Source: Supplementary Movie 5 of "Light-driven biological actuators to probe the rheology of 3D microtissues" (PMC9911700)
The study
The authors build sub-millimetre tissues from NIH 3T3 mouse fibroblasts in collagen I, anchored between two flexible T-shaped PDMS cantilevers (left and right ends). The cells stably carry an optogenetic CRY2/CIBN probe: blue light recruits ARHGEF11, an activator of RhoA, to the membrane. RhoA is a major regulator of cell contractility.

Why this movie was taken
One opto-RhoA microtissue is illuminated in its centre with blue light patterns 20, 50 and then 100 µm wide, at 2, 22 and 42 min (drawn as blue rectangles). The standard pulse is 500 ms at 1.8 mW/mm². Top: brightfield. Middle: the same brightfield with arrows for local displacement from particle image velocimetry relative to the first image, coloured 0 to 5 µm. Bottom: map of strain εxx along the long (horizontal) axis, from +2 to -8%; negative is compression, positive is stretch, and orange is about zero. Clock in min:s, 00:00 to 59:30, one image every 30 s. Scale bar 50 µm.

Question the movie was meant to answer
Does the width of the illuminated zone affect how the tissue moves and deforms, and if so where, how much and for how long?

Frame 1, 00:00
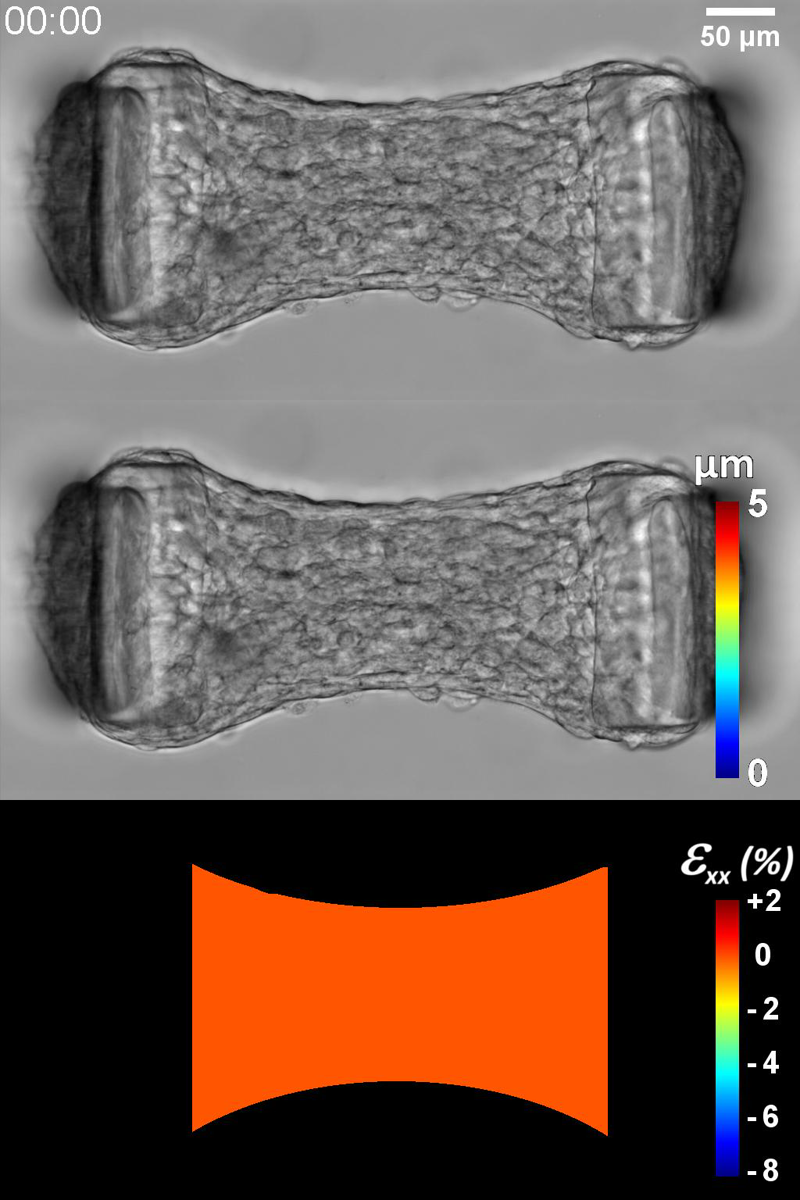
Several hundred or more NIH 3T3 fibroblasts, packed in collagen I, form a single contractile band here, wrapped around two flexible cantilevers. In such tissues, actomyosin in each cell pulls on neighbours and matrix, and the bending cantilevers resist, so the band sits under standing tension. The frame fits that: the free sides curve inward to a narrow waist, as expected when contractile tension along the edge balances inward pull from the bulk, and the cells lining those sides are stretched thin along them. Cell outlines in the bulk tend to run between the anchors, whereas near the cantilever heads they look rounder and less ordered, probably because tension there is less uniaxial.

Blue light will make CRY2 bind membrane-anchored CIBN, bringing ARHGEF11 to the membrane, where it loads RhoA with GTP. RhoA then acts through ROCK to raise myosin II activity, and through formins to promote actin assembly. Widening the central stimulated zone asks how the lit cells' shortening is shared with unlit neighbours in series, and whether the tissue recovers elastically.

No pulse has been given yet, so this is resting tone. Uniform zero strain and absent displacement arrows reflect its role as the reference image; they do not mean the tissue is unstressed.

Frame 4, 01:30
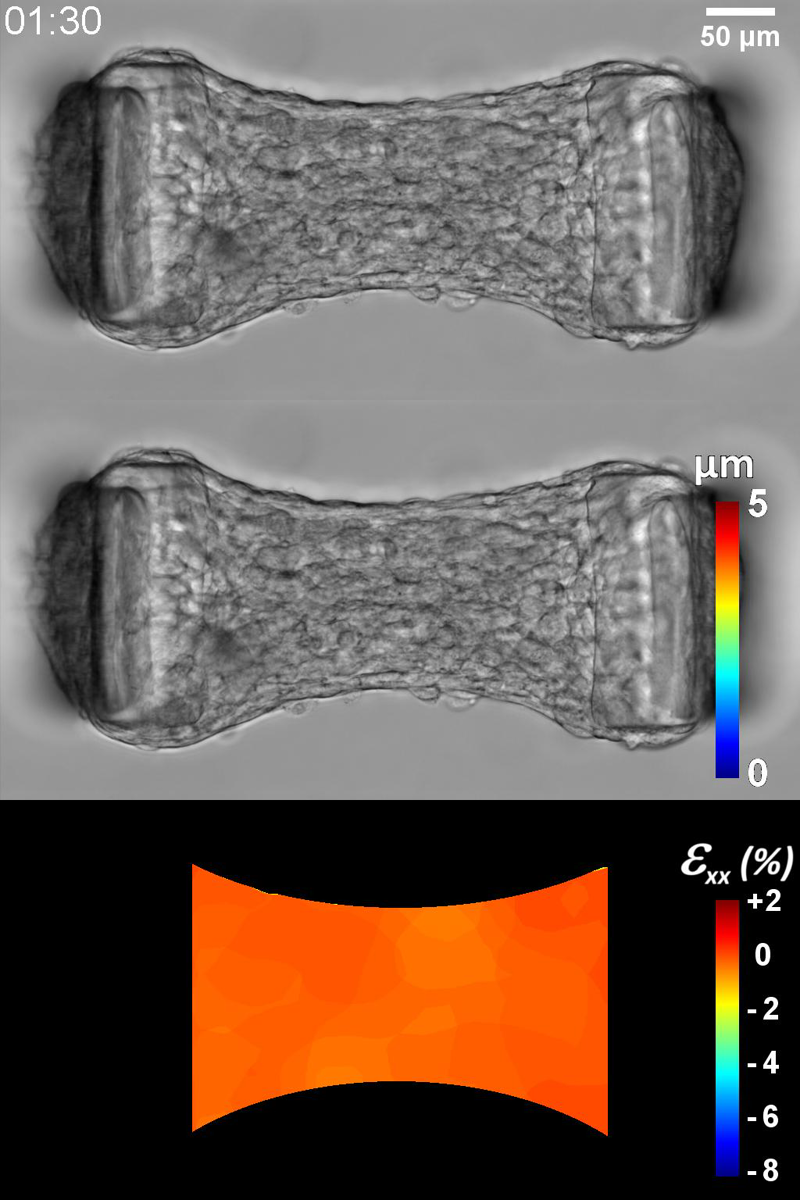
The unstimulated tissue is almost in balance: over these 90 s the fibroblasts' pull and the cantilevers' resistance nearly match, with no displacement arrows and no visible change at the waist. Resting tone nevertheless wins slightly. Both anchors creep inward by about 0.25 µm, well below the arrow threshold of roughly 0.9 µm, so the band shortens by about 0.5 µm in all. Because the two ends move in opposite directions, a shift of the whole field cannot explain it. Myosin is presumably cycling on actin throughout, and a small rise in its activity would be enough; settling of the tissue, or weak activation of the probe by imaging light, is also possible.

The strain map has broken into faint patches that stay within about half a percent of zero, and its average drifts slowly toward compression, to about -0.1%. Individual patches could be local cell activity or tracking noise. No blue pulse has been given yet, and both the noise and this slow creep form the background against which the first, 20 µm pulse at 2 min should be judged.

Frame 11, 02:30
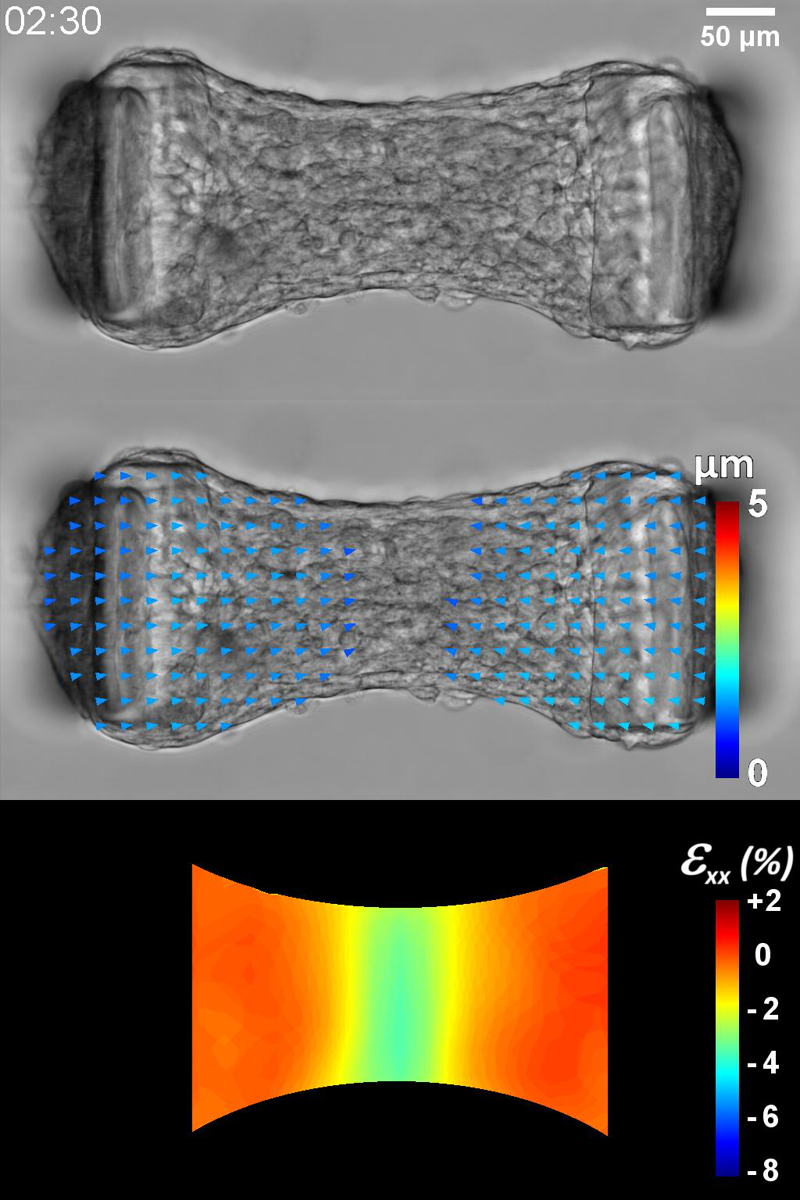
Within 30 s of the first 20 µm pulse at 02:00, the lit fibroblasts at the waist are shortening and drawing both halves of the tissue inward. This speed fits existing myosin II being switched on through recruited ARHGEF11, RhoA and ROCK, rather than new protein synthesis; the molecules themselves are not imaged here. Compression peaks at roughly 3-4% at mid-tissue, far above the earlier background, while cell outlines look almost unchanged.

The unlit flanks mostly ride along: their displacement, about 1 µm or slightly more, stays nearly uniform out to the cantilevers, so strain there is close to zero. The lit cells' pull is therefore transmitted through neighbours and collagen, and the anchors bend inward to allow net shortening. Slight stretch near the right anchor is barely above background.

Compression fades over a zone clearly wider than 20 µm. Mechanical coupling, cells extending beyond the light's edge and scattered light could all contribute, and displacement tracking also blurs sharp borders.

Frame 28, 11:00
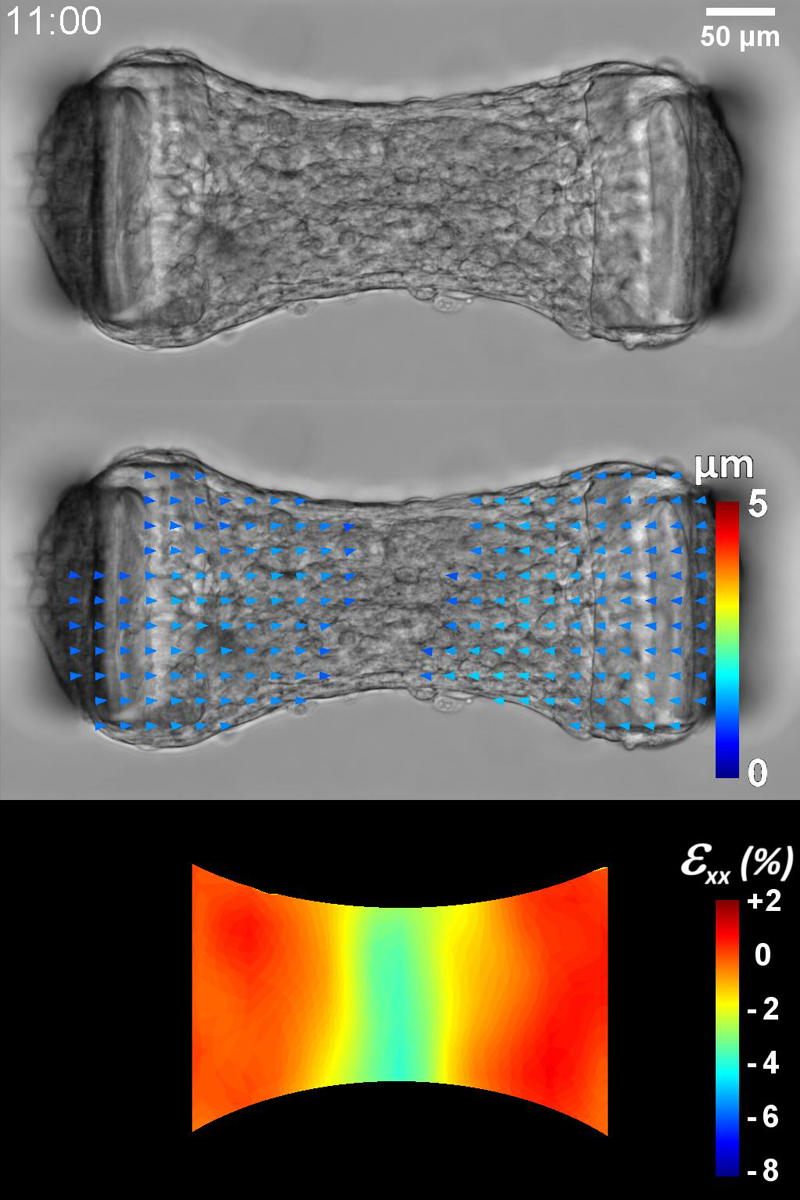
The brief 20 µm stimulus drives a contraction that far outlasts the light: the waist fibroblasts keep shortening until about 05:30-06:30, then relax more slowly. Central compression deepens to about 6%, with flank displacement slightly above 2 µm; by 11:00 these have fallen to about 3.5% and 1-1.5 µm. The rise probably reflects RhoA-ROCK signalling building up myosin activity. The decline fits CRY2 releasing CIBN, which takes about 5 min in epithelial cells carrying a similar probe (PMC5309899), followed by RhoA inactivation and myosin dephosphorylation. Stretched matrix and bent cantilevers would then pull the tissue back out.

Compression stays centred on the waist, so there is no sign of contraction spreading as a wave through unlit cells. The flanks do not simply ride along, however. At 11:00 the waist is about as compressed as at 02:30, yet the anchors are displaced about a tenth less, and weak stretch, under 1%, has built up in both flanks, strongest on the right about 3 min after the waist was shortest. The unlit tissue may be yielding viscoelastically under the centre's pull.

Meanwhile one cell on the lower free edge, just beside the lit band, rounds up and begins to swing away from the tissue. Cause and timing cannot be linked from one cell.

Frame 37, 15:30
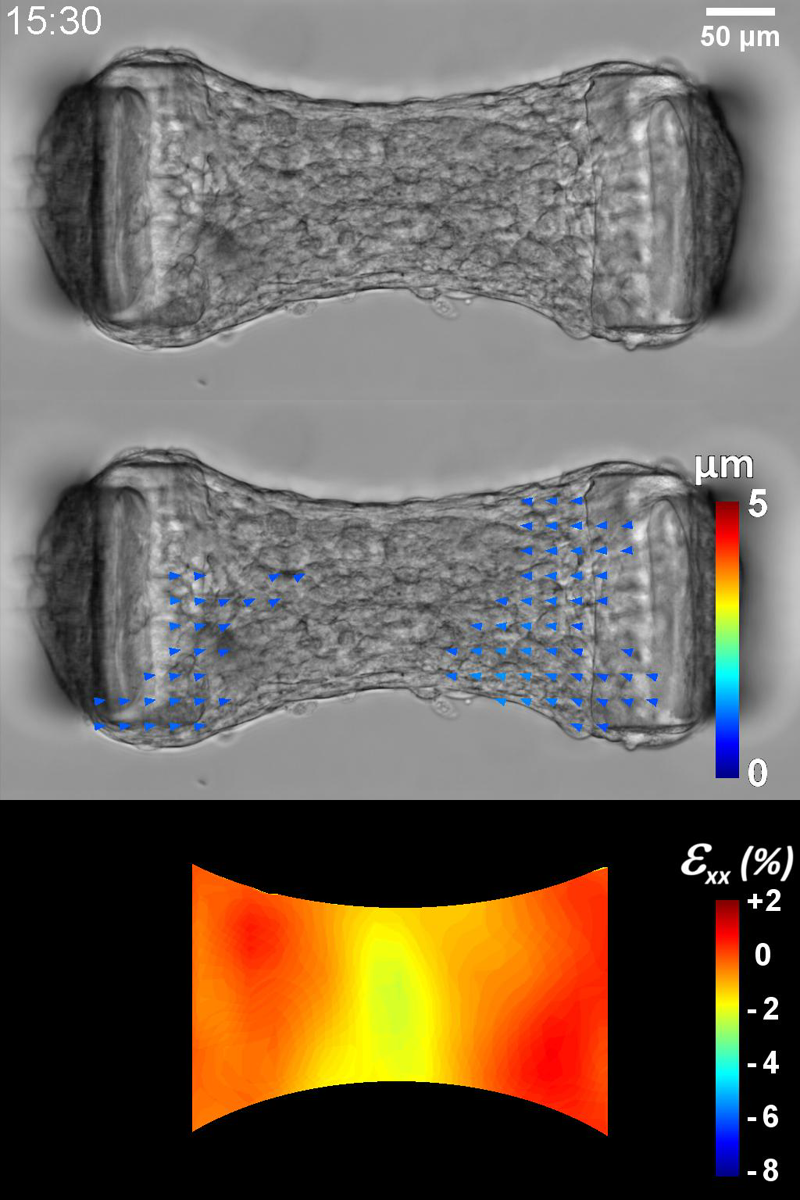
The waist fibroblasts are still relaxing, and the tissue is being drawn back toward its starting length, but recovery is slowing. Central compression falls from about 3.5% to just over 2%, with most of that loss before 13:30. Roughly two-thirds of the peak local compression is now undone. The early part fits fading RhoA-ROCK activity. The slow tail could reflect lingering myosin activity or the viscous return of cytoskeleton and collagen; strain alone cannot separate these.

The cantilevers do not recover ahead of the tissue. Arrows disappear first over most of the left anchor, then over much of the right, but each anchor is still about 0.9 µm inward, close to half of its peak, which is just at the arrow threshold. The band therefore still carries extra tension.

Weak stretch beside the right anchor barely fades as central compression drops. That favours slow or lasting rearrangement of the unlit flank over purely elastic stretching, although spontaneous drift in cell tension could contribute. Residual compression is also uneven, weaker at one free edge of the waist, suggesting that relaxation varies locally. The rounded cell at the lower free edge has swung outward and now hangs from the tissue at one end.

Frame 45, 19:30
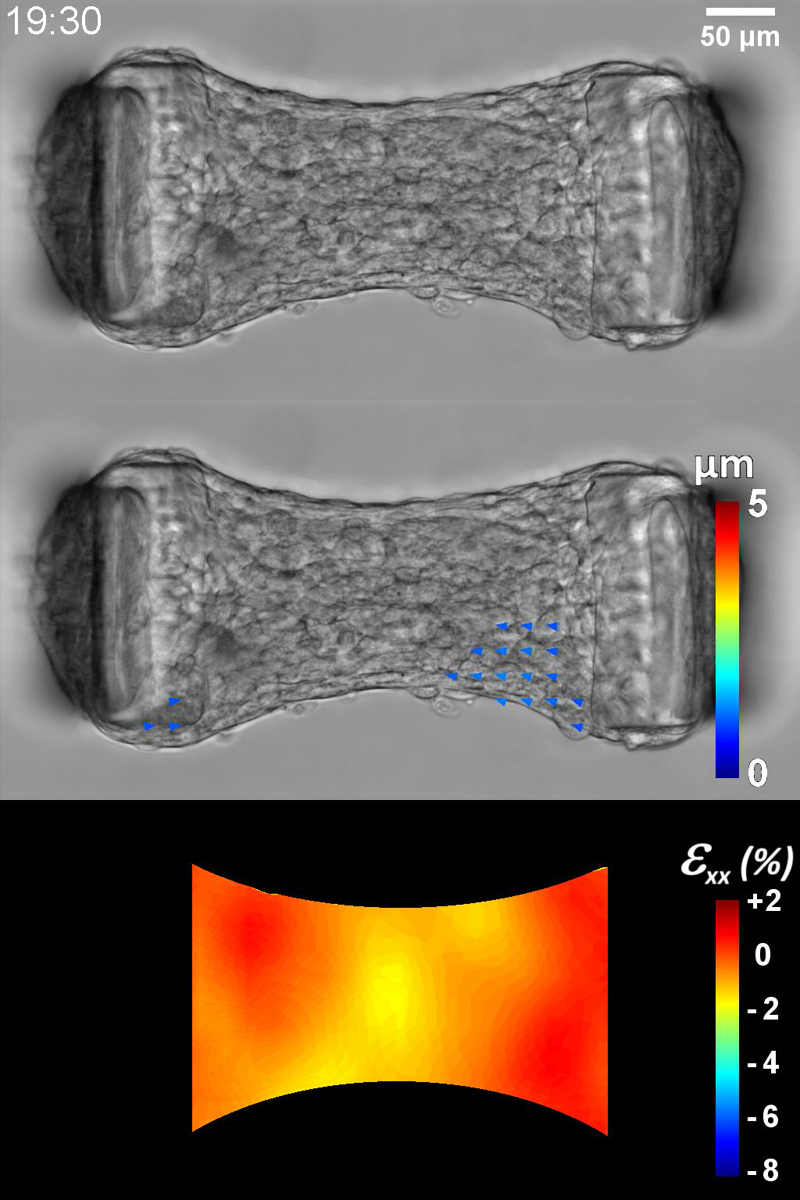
The central fibroblasts relax only slowly now: compression there eases from just over 2% to about 1.5% in four minutes. The tissue is not yet back at rest. Arrows remain only at one corner of the left anchor and in part of the right flank, but the absent arrows hide inward displacements of about 0.8 µm at each cantilever. The anchors are still about 1.6 µm closer together than at the start, some 40% of their peak approach. Because a cantilever's bending reports the force on it, end-to-end tension probably remains above its starting value, although roughly 0.65 µm of this approach had already built up before the light.

The persisting weak flank stretch offsets only a small part of the remaining waist shortening, about 0.2 of 1.6 µm, so the whole band is still shorter rather than merely redistributed. Lingering myosin activity in the once-lit cells could hold this, as could slow remodelling of cytoskeleton and collagen. Weak compression also lies off-centre near both free edges, where spontaneous changes in cell tension may contribute.

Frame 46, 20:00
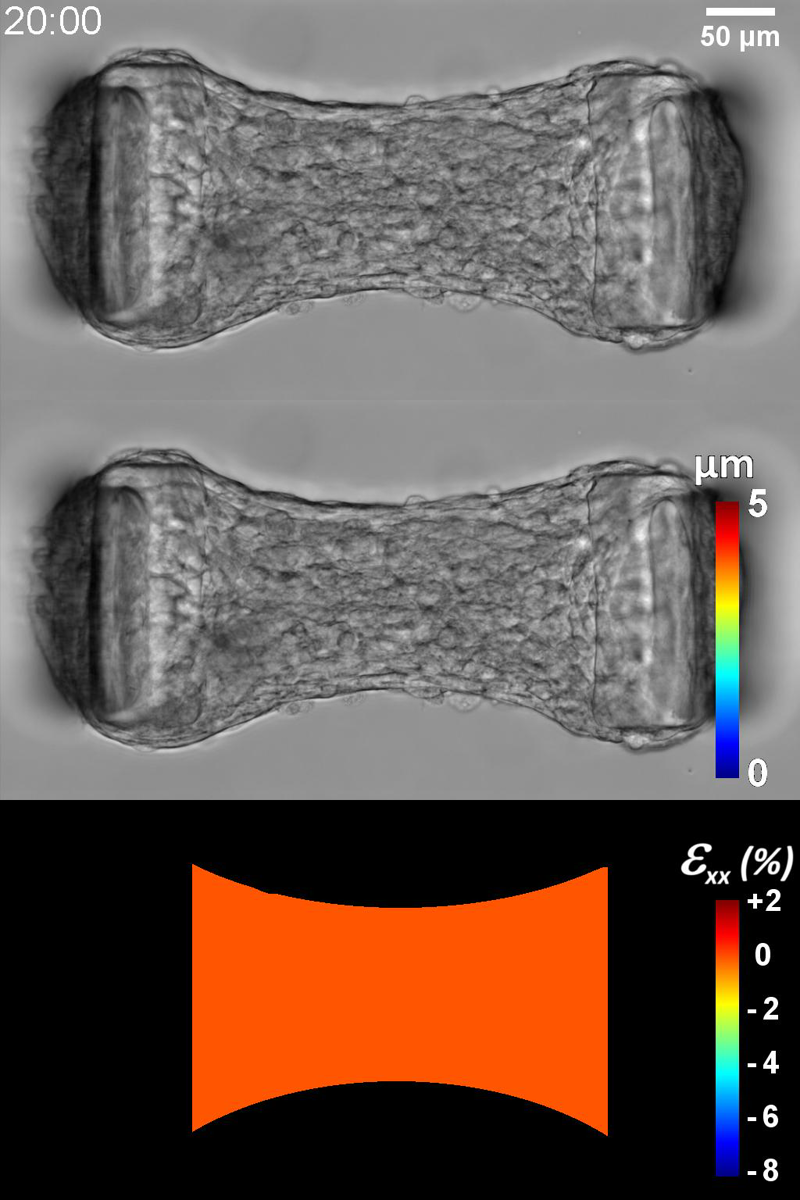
The tissue has re-lengthened out of sight. Between 19:30 and 20:00 both cantilevers jump outward, by about 1.6-1.8 µm each, and the waist stretches between them, reversing the residue of the first contraction. The anchors end about 1.9 µm further apart than at 00:00, so the band has recovered past its starting length and its resting tension is probably a little lower than at the start. In the preceding minutes recovery took place far more slowly, so a pause between recordings, during which the once-lit cells finished relaxing, is much more likely than such a movement within 30 s.

The uniform zero strain and missing arrows do not report this recovery: the measurement has been re-zeroed on this new, longer state before the 50 µm pulse.

Cell outlines in the bulk also change abruptly, rounded cells or protrusions appear along the upper free edge, and the cell that hung from the lower edge is replaced by a rounded profile pressed against it. Refocusing could add to these changes, but the movement is concentrated at the waist and opposite at the two ends, as expected from real relaxation. Whether the lowered tone follows from the stimulus or from time in culture cannot be told here.

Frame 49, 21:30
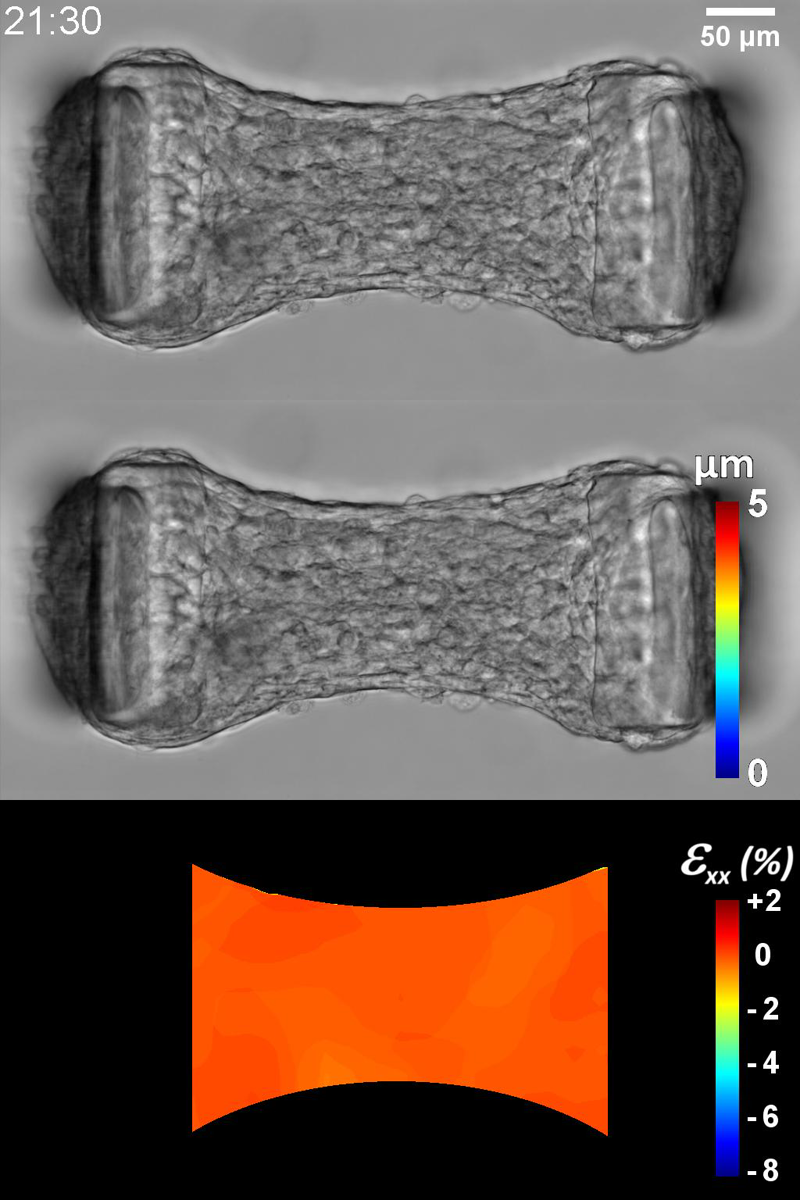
The tissue is close to mechanical balance before the 50 µm pulse: over these 90 s its resting contractility and the cantilevers' resistance nearly match, with the waist steady and no displacement arrows. The anchors creep together by only about 0.2 µm, the same direction as before the first pulse but smaller. Strain stays mostly within a few tenths of a percent of zero, in faint patches that change between images. A slightly more compressed spot at the lower free edge, left of the waist, stays under about 0.5% and could be local cell activity or tracking noise.

The waist shows no re-lengthening. That fits a tissue that has already finished recovering from the first pulse and now has, if anything, a weak tendency to contract.

The rounded cells on the free edges and the outlines in the bulk barely change, which supports a pause, with or without refocusing, rather than rapid cell rearrangement, as the cause of the jump at 20:00.

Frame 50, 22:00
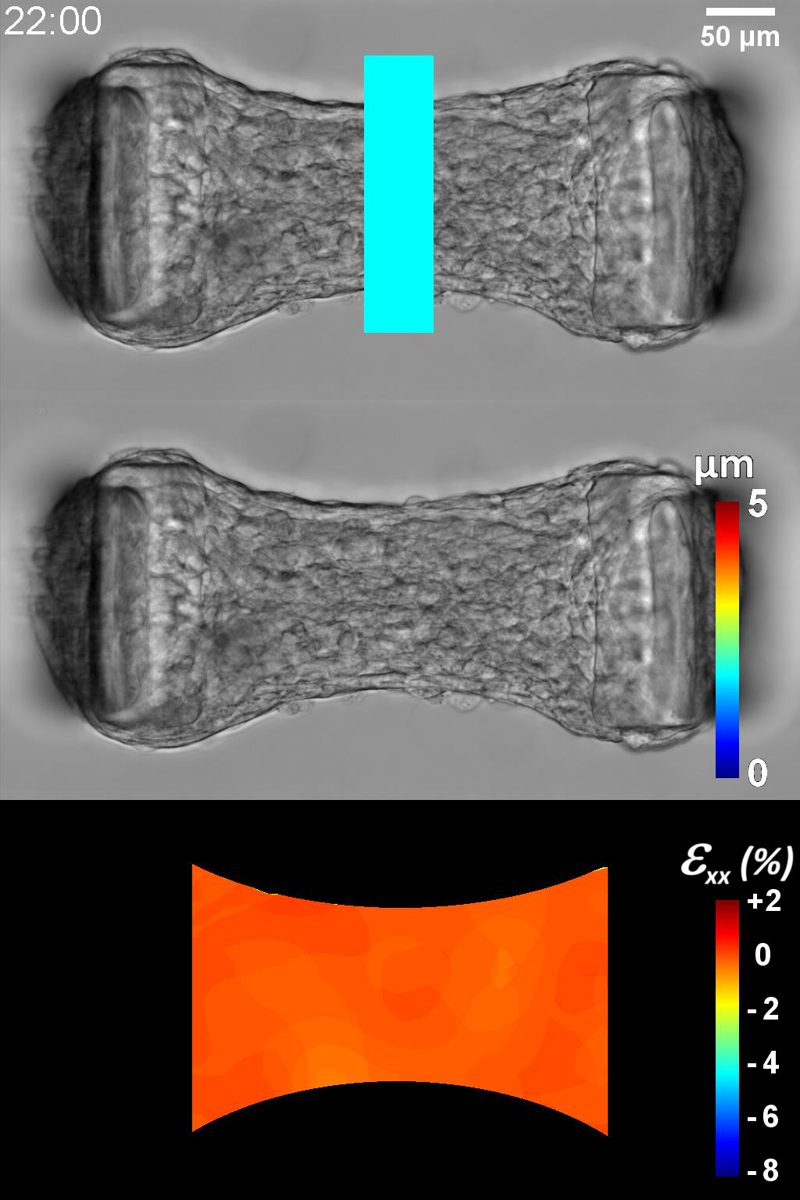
The waist fibroblasts now receive the 50 µm pulse but have not yet shortened: no displacement arrows appear, the anchors and free edges hold position, and strain in the lit band stays within a few tenths of a percent of zero. That is expected if this image was taken at or within moments of the pulse. CRY2 binds CIBN within seconds in other work, but RhoA, ROCK and myosin must then act before the tissue moves, and the first pulse's response was seen only in the image 30 s later.

The weak compressed spot at the lower free edge persists and broadens slightly, still under about 1%. It lies mostly outside the lit band and predates the light, so it is not a response to it. Its persistence makes slow local cell activity somewhat more plausible than random tracking noise.

The light now reaches 2.5 times the earlier length of tissue, placing more activated cells in series. If each shortens similarly, the anchors should be pulled in further.

